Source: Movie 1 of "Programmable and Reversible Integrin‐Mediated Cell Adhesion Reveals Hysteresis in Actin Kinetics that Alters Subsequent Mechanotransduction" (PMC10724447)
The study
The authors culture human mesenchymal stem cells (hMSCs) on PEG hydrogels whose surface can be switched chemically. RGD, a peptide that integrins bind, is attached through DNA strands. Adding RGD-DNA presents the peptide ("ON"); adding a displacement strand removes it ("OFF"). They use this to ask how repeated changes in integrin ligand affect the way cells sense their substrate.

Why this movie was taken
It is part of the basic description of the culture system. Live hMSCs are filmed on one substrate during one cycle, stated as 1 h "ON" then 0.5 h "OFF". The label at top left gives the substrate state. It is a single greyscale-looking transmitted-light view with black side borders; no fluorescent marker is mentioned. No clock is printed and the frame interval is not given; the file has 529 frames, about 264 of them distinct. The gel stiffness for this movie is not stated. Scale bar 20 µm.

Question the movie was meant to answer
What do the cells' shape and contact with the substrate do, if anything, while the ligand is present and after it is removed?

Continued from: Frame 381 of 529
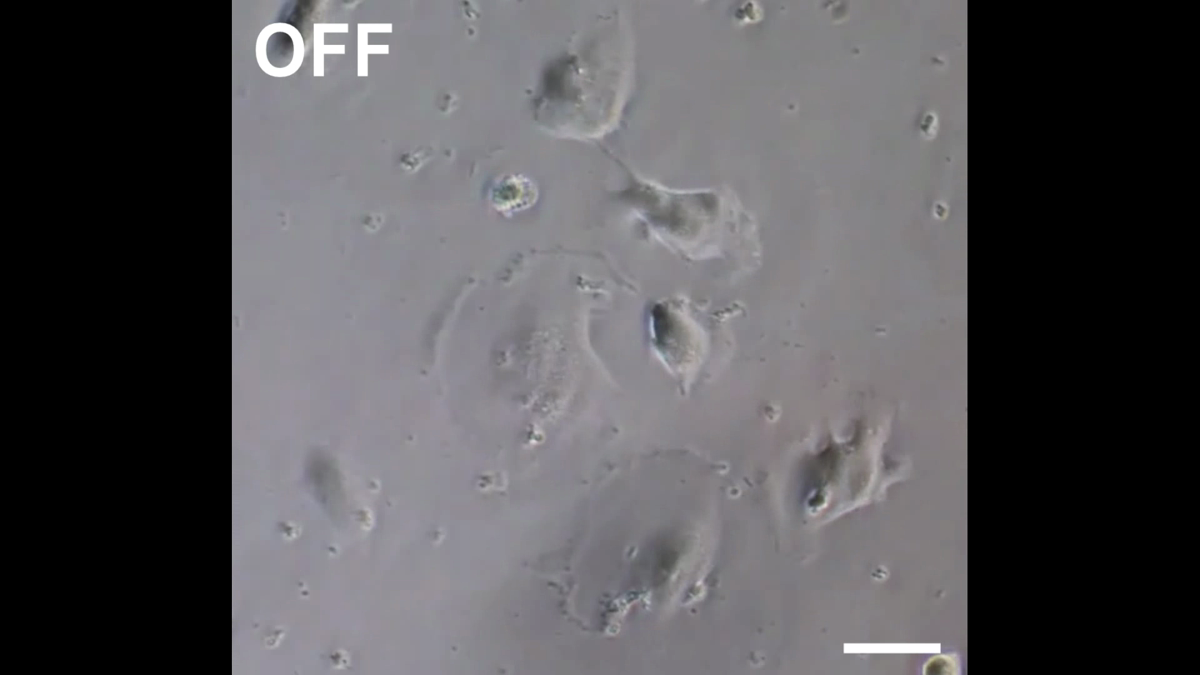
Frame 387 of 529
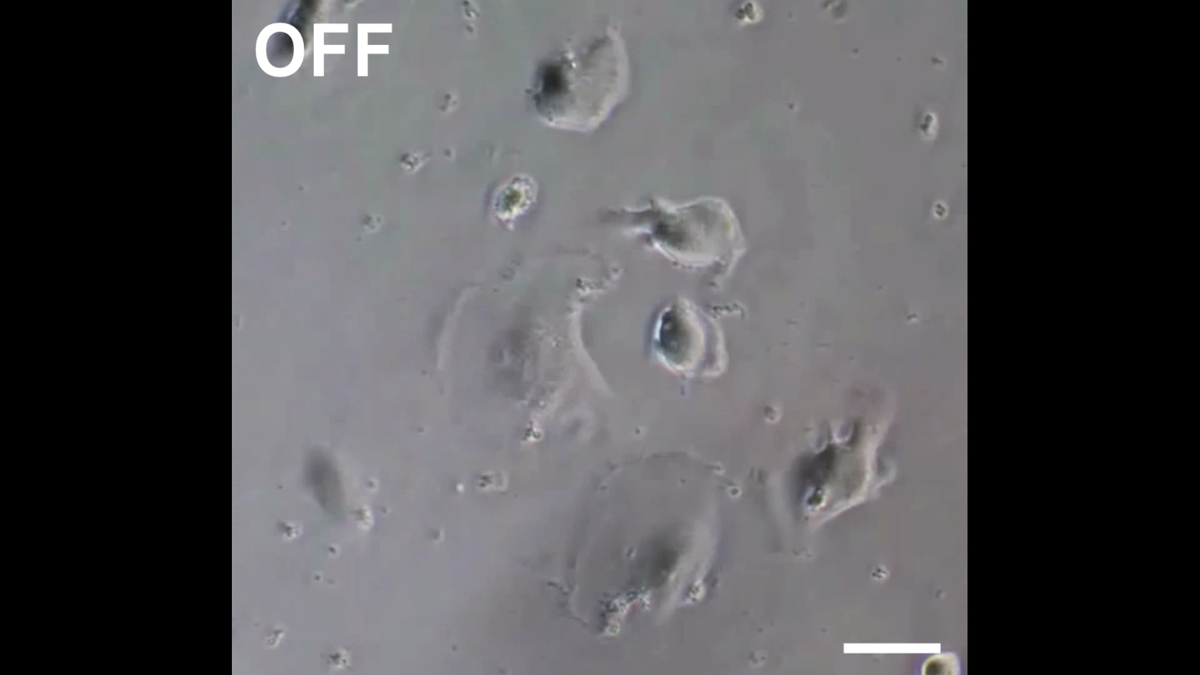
Integrin anchors appear to be failing one by one, so each cell retracts in local steps. The strand joining the two upper cells lets go at the topmost cell's end and shortens into the second within a few frames, so it was under tension and held mainly at its ends. That fits a suspended cell–cell tether better than a retraction fibre stuck along the gel. The topmost cell then blunts its upper tip by a few micrometres.

The second upper cell gathers its thin, ragged outer sheet into a thicker rim but keeps a process on the opposite side, so some attachment survives there. The right middle cell loses its lower point and becomes oval, with a residual flap beside it. The left middle cell now starts to yield: its corner nearest these two cells snaps back about 4–5 µm and its lower margin folds.

Myosin tension probably drives these recoils, with stored membrane tension contributing. The lowest cell stays broad, perhaps because more bonds remain or its tension is lower.

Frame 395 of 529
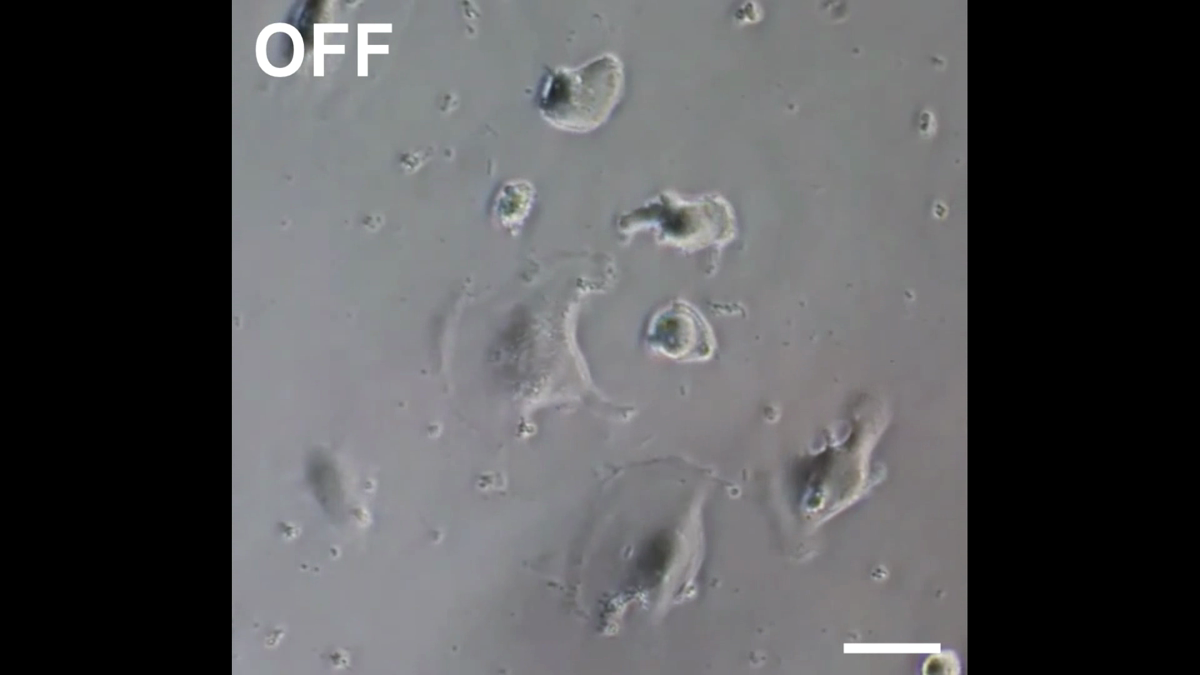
Detachment is spreading to the cells that had held out, and those already loosened are rounding up. The lowest cell, broad until now, draws in its flank nearest the former blebber by about 3 µm and gathers it into a fold, while its opposite, broad margin keeps creeping inward by about 1 µm. Its resistance was therefore a delay, and it is now losing ground on both sides. The left middle cell pulls the sheet out of its lower corner but leaves a thin strand stretching outward, probably a retraction fibre on a surviving anchor.

The right middle cell goes furthest: its flap is pulled to a point, then shortens, and its body becomes a refractile near-sphere. Cortical tension probably dominates again, much as before spreading. The second upper cell's long process shortens about 4 µm into a thick, blunt arm, so cytoplasm is being reeled in, while fine strands still trail from its other side. The topmost cell's upper tip retracts about 5 µm. The former blebber shows rounded bulges between its points, possibly blebs pushed out by renewed contraction.

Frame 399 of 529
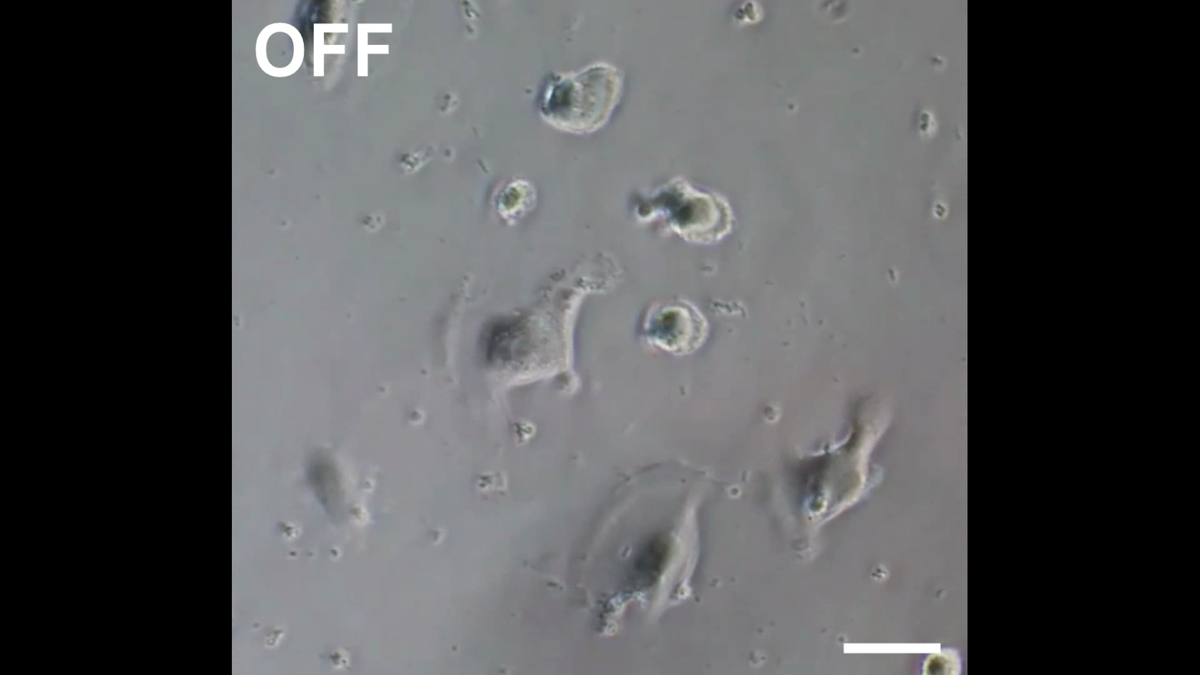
The left middle cell is now collapsing inward as its remaining anchors fail. Its outward strand lets go and shortens by about 13 µm, fastest at first, into a stubby knob, so the surviving anchor I inferred gave way under tension. The thin sheet near its upper corner withdraws almost at once and the lower margin folds into a taut edge, while the body darkens and thickens. Myosin tension is probably turning spread area back into height. A granular patch at the upper corner and the faint far rim stay put. Part of the patch is debris that settled there while the cell was spreading, but some attachment or left-behind membrane may remain around it.

The second upper cell loses its trailing strand, and its arm draws in about 3 µm as the tip balls up, as expected of an unanchored process. The right middle cell absorbs its last point into a smooth round rim. The former blebber's bulges shrink, consistent with blebs retracting. The lowest cell is still broad, but its far margin creeps in faster, by nearly 1 µm in about 40 s, so its remaining bonds are probably slipping under a rising load.

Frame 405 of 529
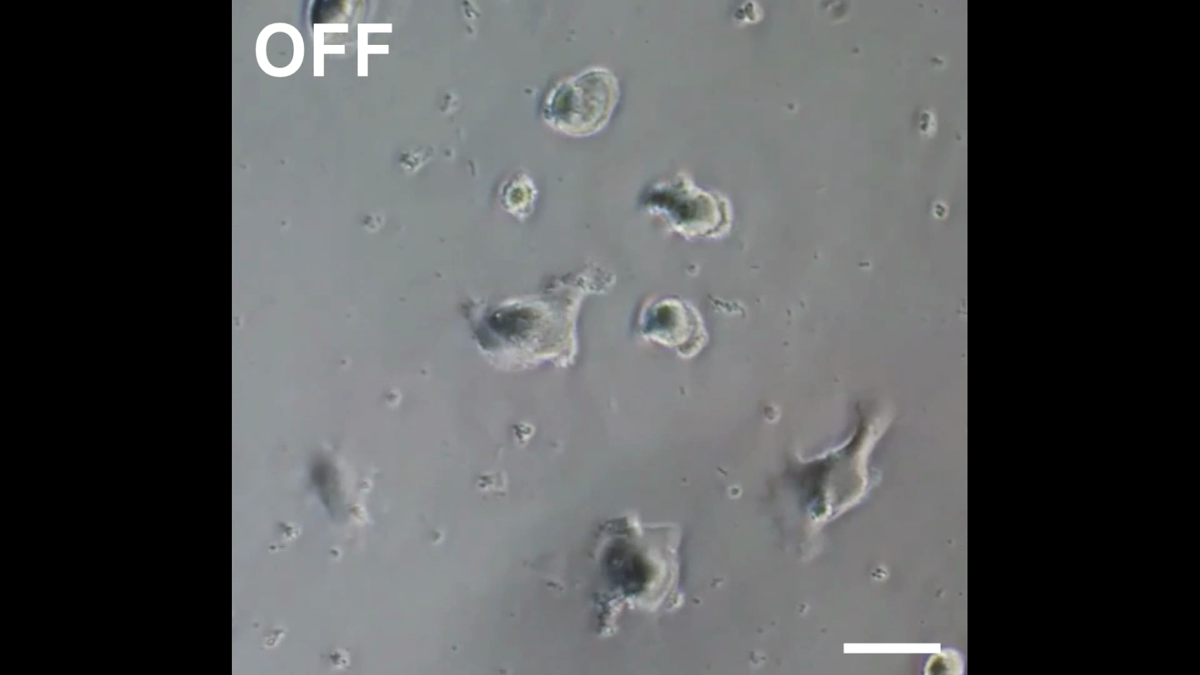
The lowest cell now loses its long hold in a sudden recoil, showing how a slow retreat turns abrupt once anchors thin out. Its broad margin creeps inward faster and faster over the first few frames and its far upper corner loosens. The corner then jumps inward about 10 µm between two frames, crumpling the broad arc into a folded cap as the body darkens and thickens. Load passed to too few integrin bonds probably broke them together, letting myosin and membrane tension recoil the sheet. Its lower corner stays joined to the granular clump on the gel, and a thin, square-cornered flap remains opposite.

The left middle cell sweeps in its far rim by roughly 5 µm and absorbs its lower knob into a rounded margin, so that rim was living cell edge rather than abandoned membrane. Its granular upper corner still clings. The rounded right middle cell pushes out a smooth lobe, probably a bleb driven by cortical contraction. The second upper cell absorbs its arm's ball-like tip, while the former blebber stays stretched between points, its bulges replaced by a concave edge.

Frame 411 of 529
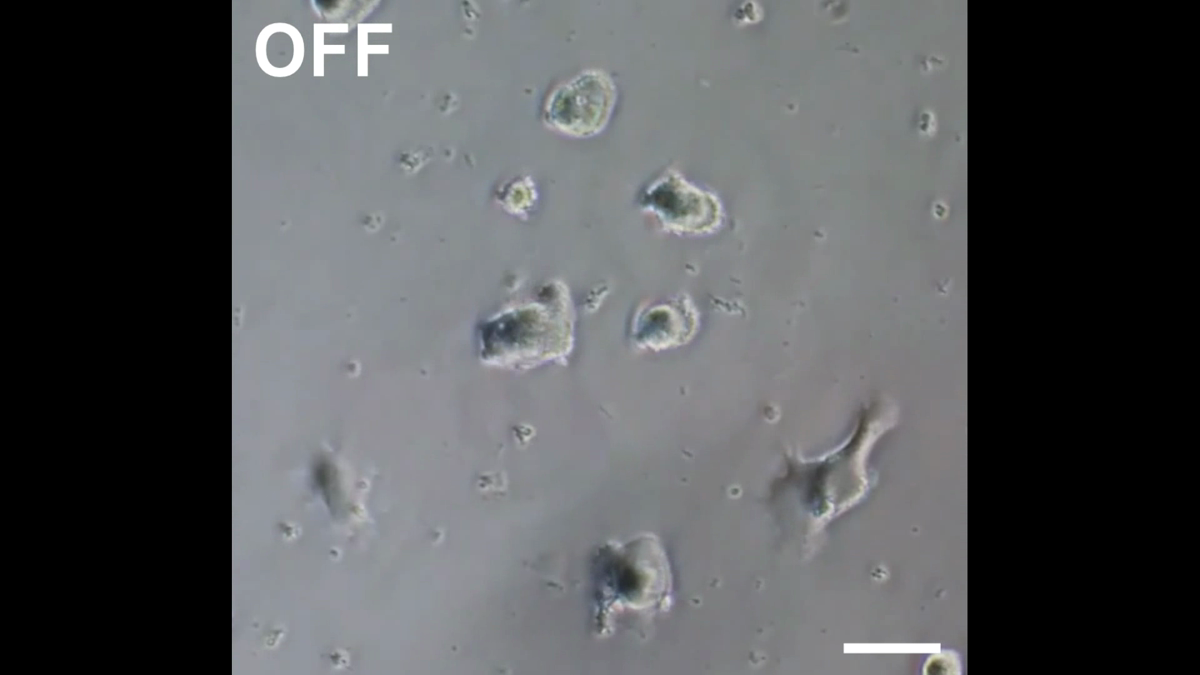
The left middle cell loses its last long reach, and the whole cell compacts to about 20 µm across. Its granular upper corner pulls in by roughly 9 µm, mostly within the first frames, ending as a short knob. A granular clump stays behind beside it; this debris settled there while the cell was spreading, so only part of the clinging corner was cell. The opposite flank then withdraws in one late step, leaving a boxy, thicker body, consistent with separate anchor groups giving way in turn.

The lowest cell first absorbs its folded cap, then its square flap rounds into an arc in the last frame, suggesting that the corner's anchor let go. Its lower corner stays joined to the granular clump. The right middle cell's lobe shifts partway around its perimeter and shrinks to a crinkled cap. This strengthens the bleb reading: a weakly attached cortex probably squeezes out membrane, then recontracts.

The second upper cell shortens its rim, while the former blebber remains stretched, so some adhesions still outlast the ligand switch.

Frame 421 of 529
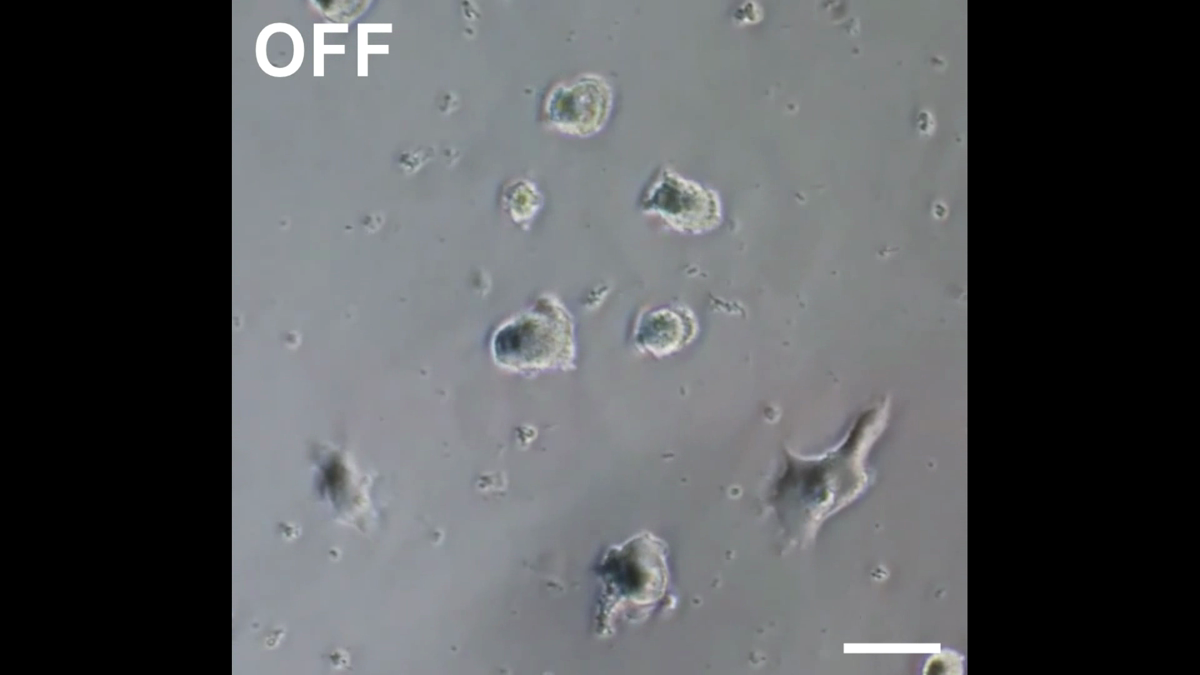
The left middle cell is smoothing into a round shape, which suggests that cortical tension, rather than a few corner anchors, now sets much of its outline. Its boxy flank first crumples to a small point, then absorbs it and bows into a smooth rim about 3 µm further in. Its upper knob shortens by 2–3 µm late on. The side facing its right neighbour stays straight with a fine tag at its lower corner, so it probably remains held there.

The lowest cell withdraws the thin flap beneath its body by about 4 µm, and its broad arc shrinks into a wrinkled edge. The particle that lodged against its margin during spreading is carried inward with the retracting edge, so it is stuck to the cell rather than to the gel. The lower corner still touches the granular clump on the gel.

The former blebber keeps its concave edge, but its long arm narrows from a blunt end to a tapered tip without shortening. It has probably lost lateral anchors while the end one survives under tension. The right middle cell's body becomes rounder beneath its persisting crinkled cap.

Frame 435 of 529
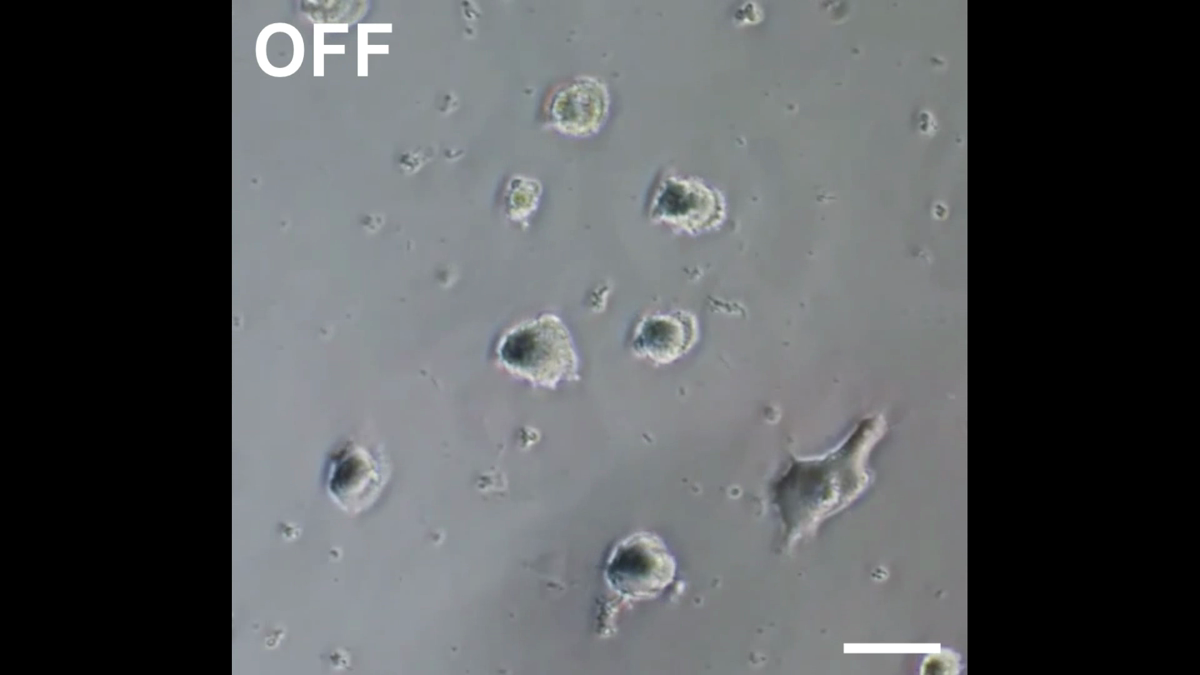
Loss of RGD anchorage now reaches the lower-left cell, and several others finish rounding as cortical tension takes over. The lower-left cell draws in its ragged, uneven fringe early on and its body becomes a compact oval, about 12 by 15 µm. A smooth, thin rim then appears on one side; it is probably slack membrane or a bleb rather than a new adhesive lamella.

The lowest cell pulls free of the granular clump and becomes nearly spherical, while the clump stays on the gel, joined at most by a fine strand. The clump had lain there since before the cell spread over it, so it may simply have been a last sticky point.

The left middle cell keeps its lower corner tag but absorbs its upper knob late, lowering that edge by about 4 µm, while its underside bulges. The second upper cell loses its upper point. The former blebber's long arm shortens about 4 µm to a knobbed tip, so its end anchor is probably failing, although its other points still hold.

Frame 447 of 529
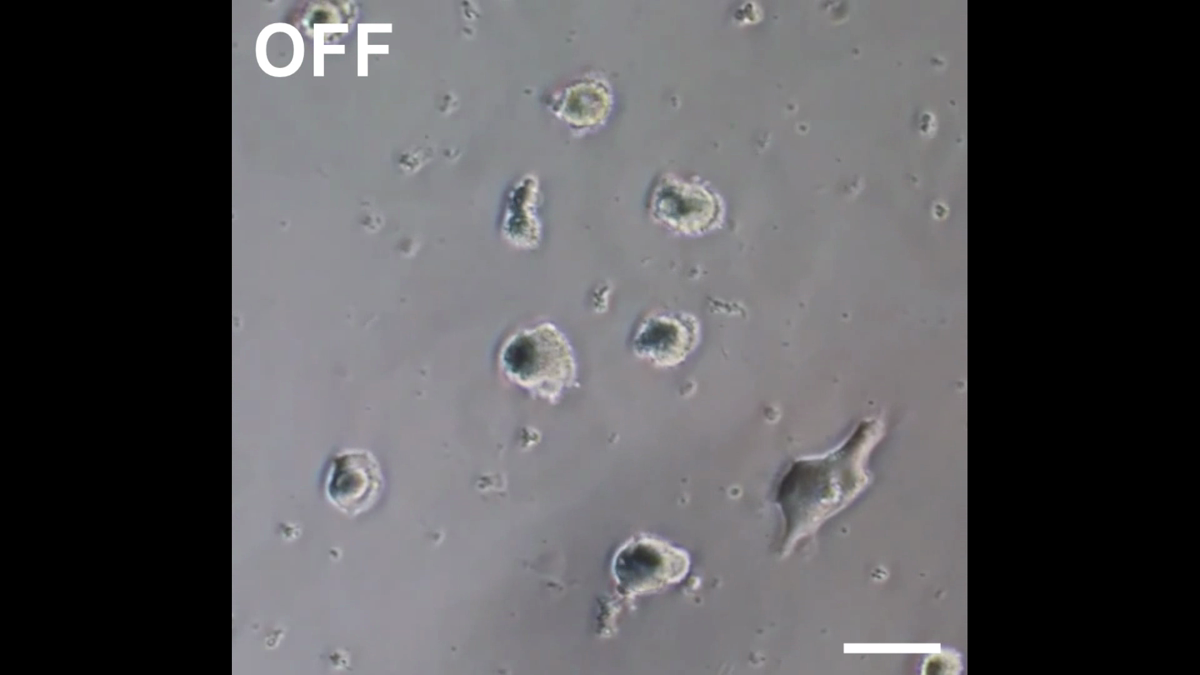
Most cells have now lost their stretched shapes, and their cortices keep contracting against weak or absent anchors. The lowest cell shows this best: soon after rounding up, it pushes a smooth lobe out of the flank beside the lodged particle, lengthening that side by about 3 µm. With no ligand to grip, this is probably a bleb driven by internal pressure rather than a new lamella. The lower-left cell draws its slack rim in by about 2 µm, which favours loose membrane over adhesive spreading there.

The smallest cell, compact and about 10 µm long, suddenly appears as a narrow, two-lobed body about 15 µm long. It probably tipped onto its side, as a barely held cell could; contraction may contribute to its waist.

The former blebber remains the exception: its flank fringe smooths and its lower point sharpens while its long arm hardly shortens, so its end anchors still bear tension. I expected the arm's anchor to fail, but it holds.

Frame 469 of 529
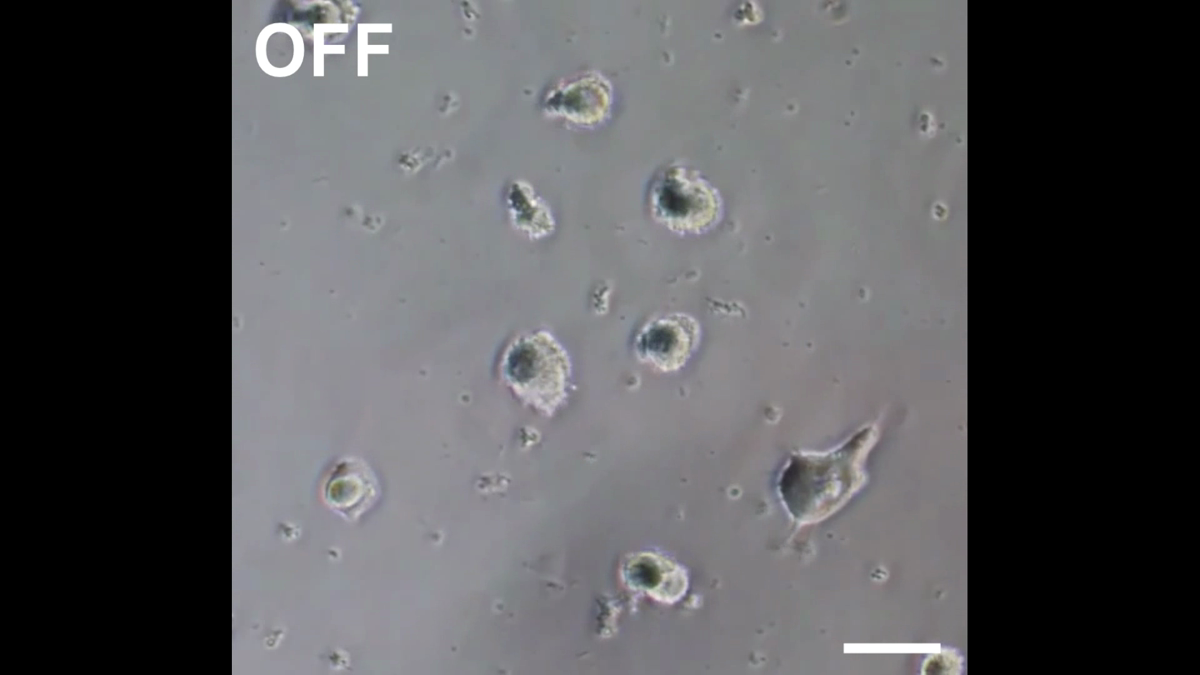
The former blebber, the last cell still stretched, now loses its lower anchor. Its lower point holds through most of the interval, then recoils about 6–7 µm late on, leaving a rounded flank with fine strands beyond it, probably retraction fibres. Its long arm narrows toward the tip but barely shortens, so that end probably still carries tension. Separate adhesion sites therefore outlast RGD removal for different times, even within one cell.

The lowest cell's lobe shrinks, swells again into a smooth dome, and is joined by brief small bulges on its underside and then its upper side. This supports blebbing: contraction probably pressurises the cytoplasm, membrane swells where it separates from the cortex, and a rebuilt cortex pulls it back. Such activity also suggests that this rounded cell is still contractile, though it does not prove health.

The smallest cell shortens to a compact outline, then reappears elongated at a new angle, favouring rocking of a barely attached body over lasting shape change.

